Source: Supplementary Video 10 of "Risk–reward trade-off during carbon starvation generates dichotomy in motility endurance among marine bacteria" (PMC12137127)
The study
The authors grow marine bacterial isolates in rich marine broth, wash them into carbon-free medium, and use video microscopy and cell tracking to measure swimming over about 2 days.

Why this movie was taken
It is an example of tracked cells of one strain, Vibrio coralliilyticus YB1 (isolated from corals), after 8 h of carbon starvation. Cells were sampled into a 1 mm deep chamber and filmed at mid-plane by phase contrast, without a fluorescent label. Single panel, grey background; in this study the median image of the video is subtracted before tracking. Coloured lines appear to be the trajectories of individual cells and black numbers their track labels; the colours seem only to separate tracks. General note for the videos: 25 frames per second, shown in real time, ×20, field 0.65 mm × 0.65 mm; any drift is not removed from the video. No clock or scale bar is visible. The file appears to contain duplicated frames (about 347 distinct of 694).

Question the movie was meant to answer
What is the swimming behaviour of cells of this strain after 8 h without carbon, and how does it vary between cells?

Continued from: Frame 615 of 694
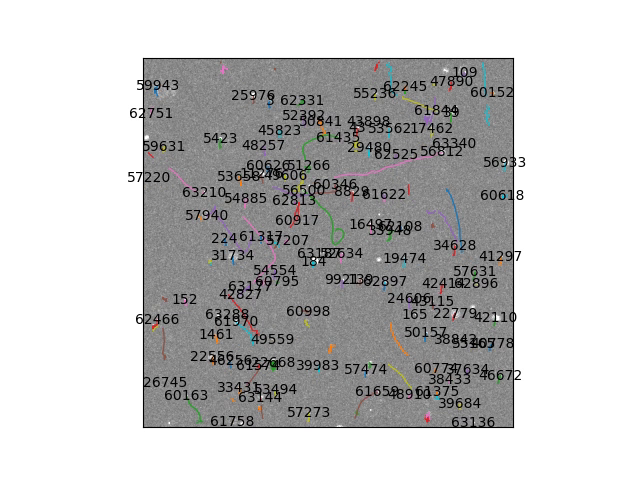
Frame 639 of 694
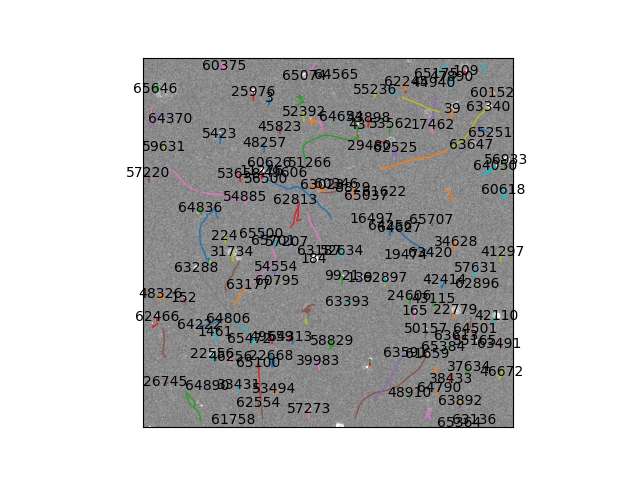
Single starved swimmers keep their thrust after turning, and most now hold a course. Cell 57940, fresh from its sharp turn, curves smoothly away for about 75 µm before tracking loses it. A straight reversal alone would have put it back on its old line, so its earlier turn probably included some added reorientation.

Cell 56500 has straightened out and adds about 70 µm at a steady pace, again near 70–75 µm/s if playback is real time. Cells 63420 and 63591, both newly tracked, cover about 90 µm each on smooth paths, at roughly 110–120 µm/s. Since 56500 has kept its lower speed through two intervals, a real difference in thrust is now likelier, though a tilted path remains possible.

Cell 64222 continues about 45–50 µm from where 61970 is lost and is probably the same swimmer. Cells 8829 and 39 drift only about 6–9 µm.

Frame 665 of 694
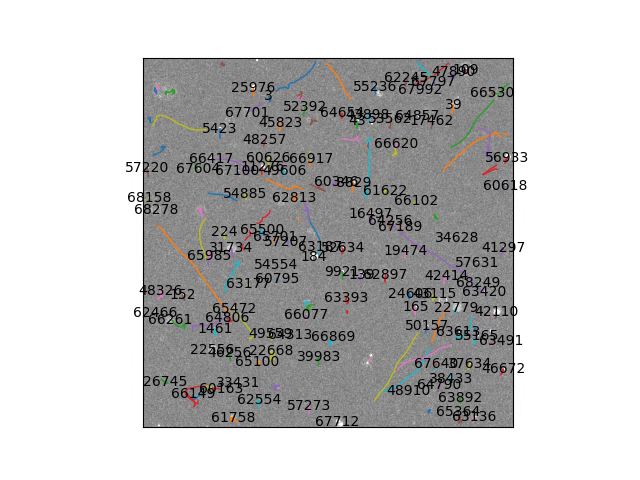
Most strong swimmers still hold their thrust, but one cell now visibly loses speed. Cell 65472 moves about 55–60 µm, slowing over several successive steps, and then its label stays almost still. Because it slows progressively, a motor weakening or pausing seems a little likelier than an abrupt tracking swap, but swimming increasingly up or down could look the same, so this is not yet evidence of an exhausted energy supply.

Other cells show no such lapse. Cell 63420 advances another 115–120 µm almost straight, 65037 covers about 100 µm on a perpendicular-looking course, and 63288 leaves a straight path of roughly 180 µm before tracking loses it near the field edge. Each moves at roughly 110–125 µm/s if playback is real time. Cell 60163 makes little headway, turns and then moves out about 60 µm, probably after motor switching.

Cell 56500 is lost, leaving its slower swimming unexplained. Cells 39 and 152 drift only about 6–8 µm.

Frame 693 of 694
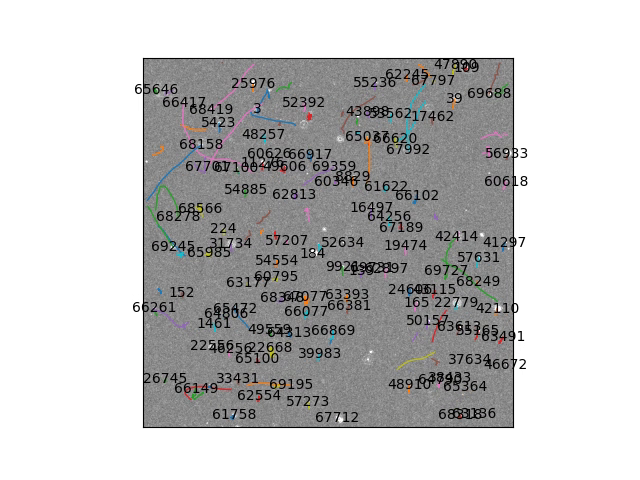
The movie ends with starved Vibrio that still have thrust and active reorientation. If playback is real time, cell 68158 swims about 130 µm almost straight, near 115 µm/s, and 67701 and 67992 cover roughly 110–120 µm each. Cell 66417 swings smoothly through about 70–90°, probably by uneven thrust or rotational diffusion. Cell 68278 instead goes out about 45 µm and comes back beside its path in a rounded hairpin; because the bend is rounded, tight steering is at least as likely as motor reversal.

Label 65472 stays almost still, perhaps without even the few micrometres of drift shown by its neighbours, so it may no longer mark a suspended cell and its apparent stop remains unexplained. Label 42414 leaves a long-stationary position at swimming speed while 69727 appears in that place, so the tracker probably swapped a drifter with a passing swimmer. The same happened with 22591, 39834 and 44798. None of these is evidence of motors switching off or on.

Cell 39 drifts only about 10 µm. After 8 h without carbon, then, vigorous swimmers coexist with cells showing little propulsion, and swimmers differ in turning and perhaps speed.

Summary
*Vibrio coralliilyticus* swims with a single polar flagellum (PMC3707849). In vibrios it is driven by a sodium gradient that respiration maintains, so starved cells must fuel swimming from reserves or recycled material. Single cells start dispersed (frame 1). By frame 89 (about 3.5 s at 25 frames per second) they divide into swimmers and drifters, and both remain until the end (about 28 s). Strong swimmers moved at roughly 90–120 µm/s in independent directions. Playback is probably real time: the file is nearly as long as the study's 30-s recordings, and doubled speeds would far exceed the 48–95 µm/s averages reported for another strain (PMC8630044).

Cell 40790 swam about 400 µm without a sharp turn (16–20 s). Cells 18040 (about 7–8 s) and 50854 (about 20–21 s) retraced their paths, probably by motor reversal. Cells 8244 (about 4 s), 41155 (about 17 s), 43979 (18–19 s) and 51534 (21–22 s) first backed up along their own lines and then turned, the order of a reverse-flick cycle. Others bent smoothly or looped locally before running on. Cells 39, 213 and 8829 followed a slow drift of about 8 µm/s. No population-wide decline was evident, but half a minute is too short to follow energy depletion.

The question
The movie answers the question partly. After 8 h without carbon, some YB1 cells clearly swim fast and persistently, while others show little propulsion beyond drift (frames 89–173 and 249). About a dozen trails longer than 40 µm are visible at a time, whereas a companion movie of an immotile starved population (*V. lentus* 5F79, 4 h) shows none. Among swimmers, some hold long arcs (frames 283, 409–493 and 559), some reverse or turn sharply (133, 219, 431–459, 493 and 525–559), and some wander locally (559–615). Cell 56500 kept a lower speed through two intervals (615–639), so thrust may also vary. Track labels cannot give the motile fraction: swimmers are relabelled after losing focus, median subtraction may hide stationary cells, and labels pass between swimmers and drifters (22591, 39834, 44798 and 42414), which mimics stopping and starting. Without earlier or unstarved samples of this strain, the effect of starvation itself cannot be judged.

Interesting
1. Cell 50854's outgoing and return legs took similar times. Forward and backward thrust may be nearly equal, letting cells explore both ways without a speed penalty. I am fairly confident it reversed, less so of equal thrust. High-speed 3D tracking with a labelled flagellum would test this and show whether the turns after reversals are flicks.

2. Turning varied within cells: 54152 turned after a long arc, 56500 left smooth loops for a sustained run, and 43979 made a long run before reversing and turning. Switching may be random in every swimmer, or cells may hold different CheY-phosphate levels. I cannot tell which. Long 3D tracks of single cells, with *cheY* mutants and unstarved controls, would separate run-to-run chance from lasting differences.

3. Drifters share the fluid with vigorous swimmers. They may have lost flagella, paused their motors, lost their sodium gradient or died. Starvation need not be the cause: in another strain in mucus or spent medium, only about 75% of cells were motile (PMC8630044). Sorting by motility, then staining flagella, measuring membrane potential and viability, and adding carbon back would test these. Drift was not uniform: label 39 moved about 230 µm but 109 only about 100 µm, in nearly the same direction. That suggests fluid flow differing with depth more than stage drift alone, and killed cells would calibrate it.

